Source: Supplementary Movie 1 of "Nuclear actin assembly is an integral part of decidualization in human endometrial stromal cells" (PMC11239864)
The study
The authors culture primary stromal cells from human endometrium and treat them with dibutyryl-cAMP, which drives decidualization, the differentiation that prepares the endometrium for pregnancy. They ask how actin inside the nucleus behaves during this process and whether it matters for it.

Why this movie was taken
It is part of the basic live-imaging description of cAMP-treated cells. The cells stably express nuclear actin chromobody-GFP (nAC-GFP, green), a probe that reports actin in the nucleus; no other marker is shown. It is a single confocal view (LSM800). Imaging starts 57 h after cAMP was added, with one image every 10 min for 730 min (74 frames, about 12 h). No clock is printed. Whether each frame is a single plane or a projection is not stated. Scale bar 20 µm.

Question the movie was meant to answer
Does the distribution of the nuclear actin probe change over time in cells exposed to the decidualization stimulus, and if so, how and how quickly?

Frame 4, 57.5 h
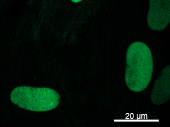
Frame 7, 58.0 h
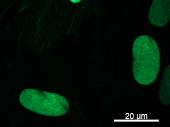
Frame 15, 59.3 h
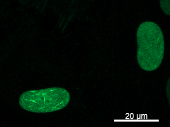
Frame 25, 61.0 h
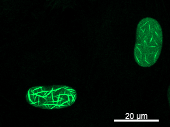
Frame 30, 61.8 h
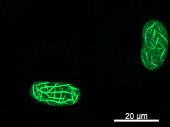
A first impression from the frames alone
Nuclei under the same treatment switch about 1.5 h apart, each rapidly compared with 57 h of exposure. Frames: the lower nucleus goes from grain to many threads between 58.7 and 59.3 h. The upright one has only a few faint threads at 60.3-60.7 h and many by 61.0 h. Slow exposure followed by a short, cell-specific transition suggests a threshold, such as a critical free-actin concentration or activation of a nucleator, rather than gradual accumulation of filaments. The threshold is inference.

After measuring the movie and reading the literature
Neighbouring nuclei grow actin threads hours apart
Two neighbouring nuclei given the same differentiation signal for over two days each filled with actin threads over about two hours, the second about an hour and a half after the first, but none of three nuclei that could be judged in a companion movie made such a quick, complete change.

The observation holds, in two of two nuclei. In Movie 1 two stromal nuclei under the same cAMP and the same laser turn from smooth to threaded at different times. Half-conversion comes near 59.9 h in the lower nucleus and 61.3 h in the upright one; the lag is 1.35-1.7 h over three measures and 1.43-1.50 h over six filter and clipping settings. Nuclear area is steady and clipping is practically absent at onset, so display, focus and drift do not explain it.

"Switch" is too strong. Each conversion takes roughly two hours, at least as long as the lag, and faint rods precede the jump in the upright nucleus. In Movie 2 onset is again asynchronous: one nucleus starts near 59 h, another around 62-64 h, and a dim one shows no threads through 69 h. But none of three informative nuclei there converts quickly. The large one already has threads at 57 h and thickens its network over 12 h; two others stay at short rods for as long as seen. The paper's counts also suggest that many cells sit in a non-network state for long, about 15 h if it is a transit stage (bars read by eye).

What sets the moment is untested. Nuclear actin about doubles in bulk by 48 h and its exporter XPO6 falls, which would suit a critical concentration, but no single-cell level is measured. A nucleator trigger or plain spread in differentiation timing would look the same, and a sudden onset with exponential filling fits as well as a sigmoid. Imaging is not excluded as a contributor: four of eight initially smooth nuclei start during the movies, somewhat more than the population rates predict, though the movies were selected and untreated cells imaged alike stay smooth for 300 min. Probe level is a partial confound, because the nuclei that stay smooth in Movie 2 are the dimmest and sparse threads there could be missed.

The source paper has most of this. Fig. 1d prints this field with the stagger visible, the text says assembly takes hours, and the Discussion proposes that polymerization starts days after the stimulus at a critical concentration. It does not time or comment on the asynchrony. Single-cell timing of nuclear actin assembly exists for ferroptosis. What is left is a lag measured in two nuclei and a weak lead that sparse filaments and dense network may be separable steps.

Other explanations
1. Nucleator or signalling trigger: about 30% as the timing event. For: calcium/GPCR signals assemble nuclear actin fast (PMC6872576). Against: those are transient, these filaments last hours. Untested here.
2. Ordinary spread in differentiation timing with no threshold: about 30%; two nuclei cannot exclude it. It may coexist with any mechanism.
3. Illumination or start of imaging: about 20% as a contributor. For: 4 of 8 nuclei that looked thread-free at the start begin within the movie, against about 8-24% expected over 12 h from the population bars; P(4 or more of 8) = 0.002, 0.077 and 0.10 at rates of 0.08, 0.22 and 0.24. All begin within about 7 h of imaging. Against: the movies were chosen to show assembly, so these P values overstate it; some nuclei are threaded at frame 1; untreated cells imaged alike show none over 300 min (Fig. 1e); equally exposed neighbours differ by 1.5 h. Not excluded.
4. Probe level: about 15%. For: in Movie 1 the brighter nucleus goes first (median 131 v 121), and in Movie 2 the nuclei that stay smooth are the dimmest. Against: nuclei at about 60 and 40 grey levels do start. Dense threads rescaled to 25-35 stay detectable (ridge95 0.21-0.24), but early sparse threads (frame 24) fall to 0.12, near background, so sparse threads in the dimmest nuclei cannot be excluded. Bulk actin is unchanged by the probe.
5. Focus or detection shift: about 5%; different times, stable area, no clipping at onset.

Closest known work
Nearest: PMC11239864, the source (opened): same field, same hours-long kinetics, same threshold idea. Left as new: only the measured lag and duration in 2 nuclei, and the contrast with Movie 2.
PMC12727941 (opened in passages): nAC-TagGFP2 in HT-1080 ferroptosis; bundles about 90 min after drug, about 35% of cells, 25 cells timed. Same kind of single-cell timing; differs in being acute, transient and in dying cells.
PMC6872576 (opened in passages): calcium/GPCR-induced nuclear actin in NIH3T3 with nAC-GFP, spatial-variance readout; rapid and short-lived rather than after days.
PMC10885181 (opened in passages): review; polymerization above a critical concentration, XPO6 control; no decidual timing.
PMC4577826 (abstract only): Formin-2/Spire after DNA damage, the nucleator rival.

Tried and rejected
Automatic tracking of the dim left nucleus in Movie 2 merged with bright cytoplasm; that curve was discarded for hand-placed discs, valid only from about frame 24. The first Movie 2 tracker lost three nuclei. The dim middle nucleus rises in ridge95 from 0.07 to about 0.12 at 17-24 grey levels; I read this as falling signal-to-noise and edge effects, but it is not proven. Sigmoid shape as evidence for a threshold: rejected, onset-plus-exponential fits as well or better. Probe brightness as sole determinant of order: rejected by Movie 2. My earlier statement that the top-edge nucleus was already threaded by 58.3 h: withdrawn as a timing, since only a clipped sliver is seen. Excess of onsets during imaging: computed but biased by movie selection, and several of the 8 nuclei leave view early.

